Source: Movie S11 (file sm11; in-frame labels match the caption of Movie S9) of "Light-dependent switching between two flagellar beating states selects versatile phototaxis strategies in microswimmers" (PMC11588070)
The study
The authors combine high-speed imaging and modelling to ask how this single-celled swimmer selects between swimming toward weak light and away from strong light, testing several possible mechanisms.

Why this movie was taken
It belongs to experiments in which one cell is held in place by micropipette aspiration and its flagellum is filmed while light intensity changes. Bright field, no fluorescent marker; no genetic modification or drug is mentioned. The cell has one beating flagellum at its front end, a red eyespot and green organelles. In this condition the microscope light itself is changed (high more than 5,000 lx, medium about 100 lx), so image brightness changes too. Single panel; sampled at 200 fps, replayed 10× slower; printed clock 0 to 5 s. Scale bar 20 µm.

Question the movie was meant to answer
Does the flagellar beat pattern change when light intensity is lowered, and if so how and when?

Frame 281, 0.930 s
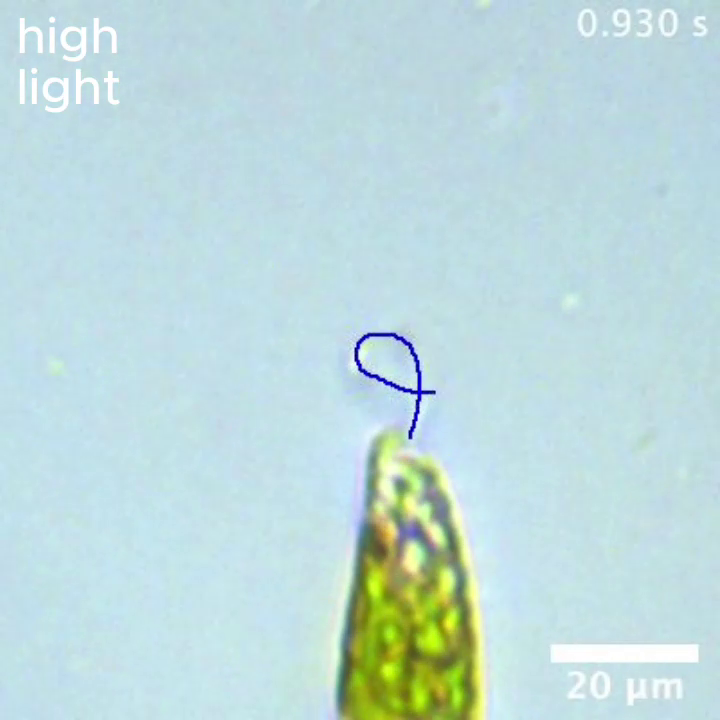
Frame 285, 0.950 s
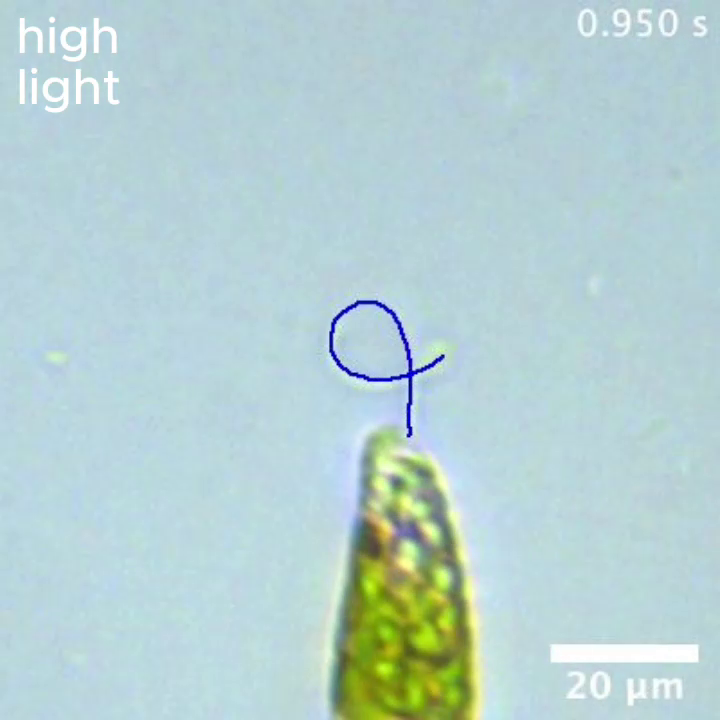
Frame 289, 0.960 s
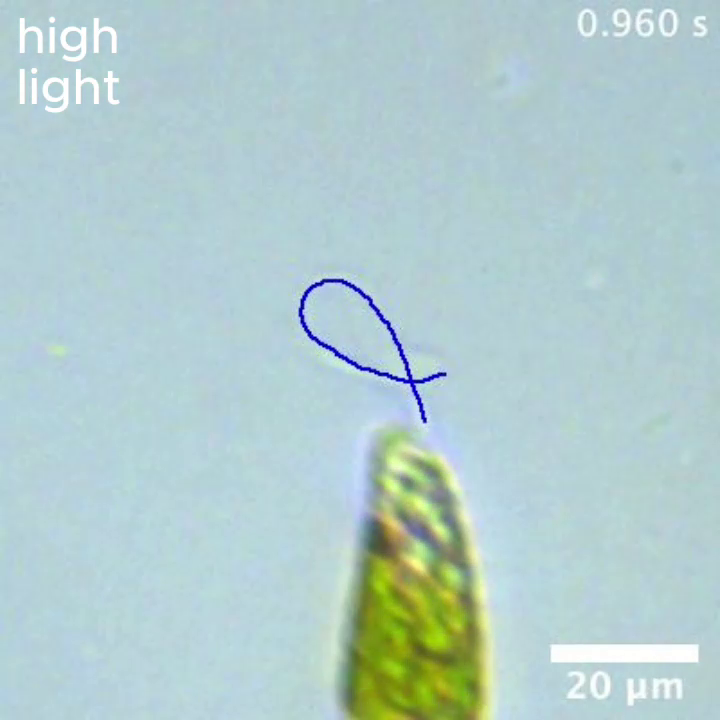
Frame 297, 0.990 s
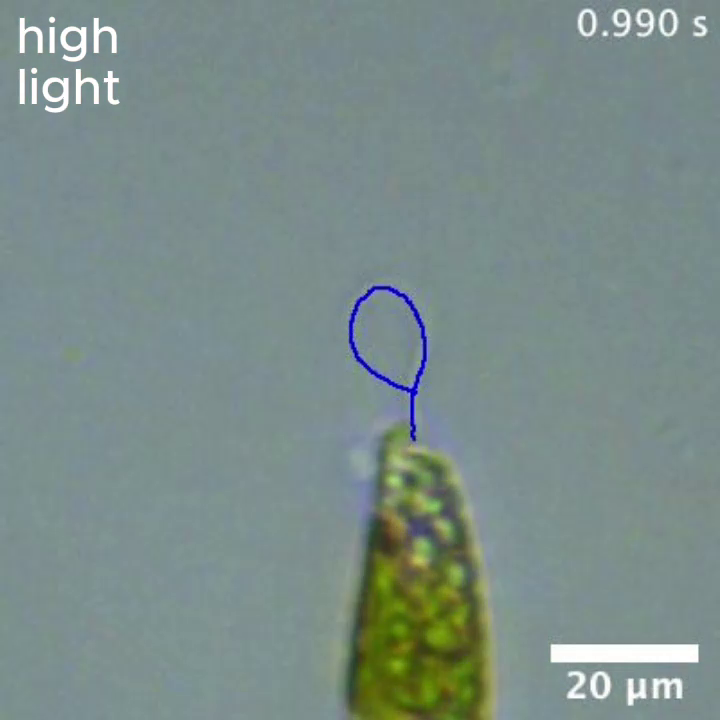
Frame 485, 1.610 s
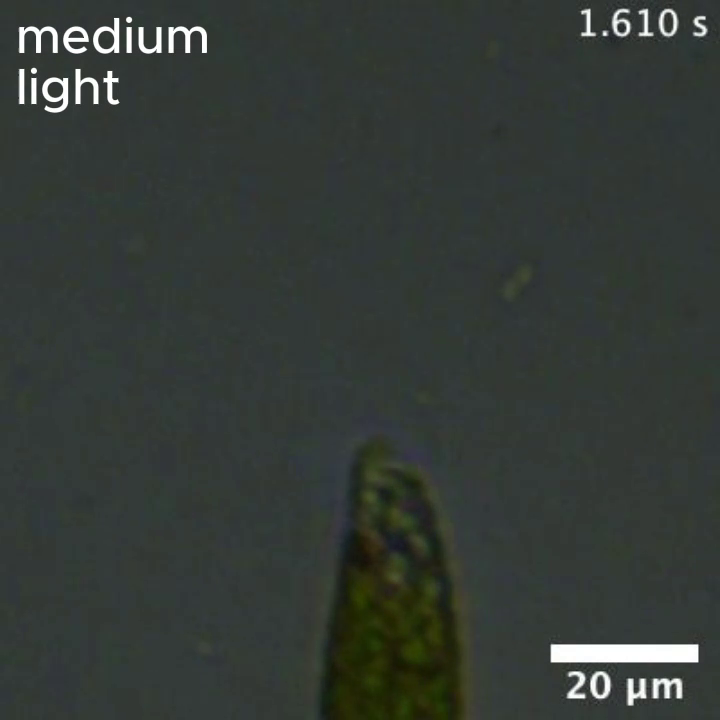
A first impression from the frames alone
Beat quickens and shrinks before its direction changes: a two-stage switch. Seen: after dimming begins, loops still form ahead of the tip, but cycles shorten from about 50 ms to 30-40 ms and peak reach falls from over 25 µm to 12-14 µm. Only from about 1.28 s do loops lie beside both flanks. Inference: axonemal rate and bend size may be controlled separately from the bias that sets beat direction, rather than one toggle between two fixed beats. Smaller loops could also simply need less viscous work and so cycle faster. One cell, with a falling and stepped light level.

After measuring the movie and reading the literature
Dimming light quickens Euglena's beat before it flips
When strong light was dimmed, one held Euglena cell (1 of 1 filmed) first beat closer and tilted, was clearly beating faster about 0.15 s later, and then swung its flagellum back along its flanks; in one other cell given brighter light, rate and direction changed together instead.

This rests on one cell and one dimming event, and the tests that separate control of rate and direction would need (more cells, a clean step, undimmed controls) cannot be run here. The one movie that could test it, the opposite step in another cell, went against it.

Euglena pulls itself with one flagellum that loops ahead of the cell when turning and sweeps along the flanks when swimming. The first reader proposed that after dimming the beat first quickens and shrinks and only later changes direction.

The quickening is seen. Before dimming, loops repeat every 50 ms, in the traces and in untraced beats counted by eye. From 0.92 to 1.26 s nine intervals average 38 ms. It is not immediate: the first three average 43 ms and include one of 60 ms, and the spectral peak is 21 Hz at 0.93-1.09 s, against 30 Hz at 1.09-1.28 s. Sustained quickening is secure only from about 1.05-1.09 s. Reach falls from 28-33 µm to 21-24, then to 14-16 µm.

The ordering is only partly right. Brightness starts falling at about 0.92 s and ramps down until 1.13 s. By the paper's own angle definition the beat points 78-92 degrees before dimming, 121 degrees in the first altered cycle, and 100-132 degrees until 1.27 s. The distal flagellum already lies beside the left flank at 1.02-1.04 s. So direction begins to shift with reach, earlier than secure quickening. What comes later, at 1.27-1.34 s, is an abrupt flip to loops on both flanks, on a light plateau, with no further change in period. Part of the shrinkage may be foreshortening: traced length falls from 51 to 30 µm.

In the reverse-step movie the swimming beat runs at 37-39 Hz until the switch, then slows to 30-33 Hz as reach and direction change over one or two beats. In both cells (2 of 2) the swimming beat is the faster; a lead of rate over the flip is seen in 1 of 2.

The supplement already says switching is continuous, through a few transient beats that were set aside, and Fig 6C(ii) shows beat angle rising just before it drops. Six searches found no report of rate or reach through the switch; the 2018 beat-switching paper was not accessible.

The best reading is a graded transition, under a graded light change, from a slow forward beat to a fast swept-back one. Its cause is untested. Smaller loops cycling faster, projection, and separate control all remain possible.

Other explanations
(1) Separate control of rate/size and of direction (about 10%). For: rate is at its later value about 0.2 s before the flip. Against: beat angle shifts about 40 deg in the first altered cycle, earlier than secure quickening, and the one reverse-step cell changes rate and direction together. 
(2) Projection: the beat rotates out of the focal plane, so reach and visible length shrink in 2D (about 15%, mainly a contributor). For: projected length 51 to 30 um. Against: cannot shorten the period. 
(3) Smaller loops cycle faster because of less viscous work (about 10%). For: reach drops (0.96 s) before secure quickening (about 1.05-1.09 s). Against: the period does not shorten further as reach falls from 21-24 to 14-16 um. Not tested by a hydrodynamic estimate. 
(4) Handling or rate drift (about 5%). The tip moves tens of pixels (up to about 60 px, 8 um) from 1.1 to 2.2 s, and a constant ~43 Hz shake runs throughout. Against: registration removes displacement; the change starts at 0.93 s. Spontaneous drift cannot be excluded without undimmed cells.

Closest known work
Nearest, opened: PMC11588070 (source). Same: two beat states, continuous switching through transient beats, beat-angle trace. Left as new: only the rate and reach through one dimming event. 
PMC8075587 (opened, passages): Euglena spinning-lasso beat on a capillary; says, citing Tsang et al. 2018, that flagellar extension from the cell changes with light signals; no time course of rate in the passages read. Its references list Geyer et al. 2016 on independent control of static and dynamic parts of the Chlamydomonas beat, the nearest analogue of the inference; not opened. 
PMC5325543 and PMC7616094: abstracts only, not opened (Euglena photophobic motions; Chlamydomonas adaptive photoresponse). 
Tsang et al. 2018, Nature Physics, was not found in the open set; any frequency data there are unchecked.

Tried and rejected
Body shake as a rate readout: dominated by a constant ~43 Hz line before and after dimming. Pixel spectra of the stabilised movie after 1.53 s: peaks barely above background, so whether the faster rate persists cannot be told; in high light the same method found 20-22 Hz in several windows but not all. Blue-pixel detection without size filtering picked up cell pigment and was replaced. Peaks of mean position, an alternative to reach, gave less regular intervals (50, 30, 60, 40, 40, 30, 60, 40 ms from 0.91 s, probably missing a beat). My earlier wording that rate changed within one stroke was withdrawn on these grounds.

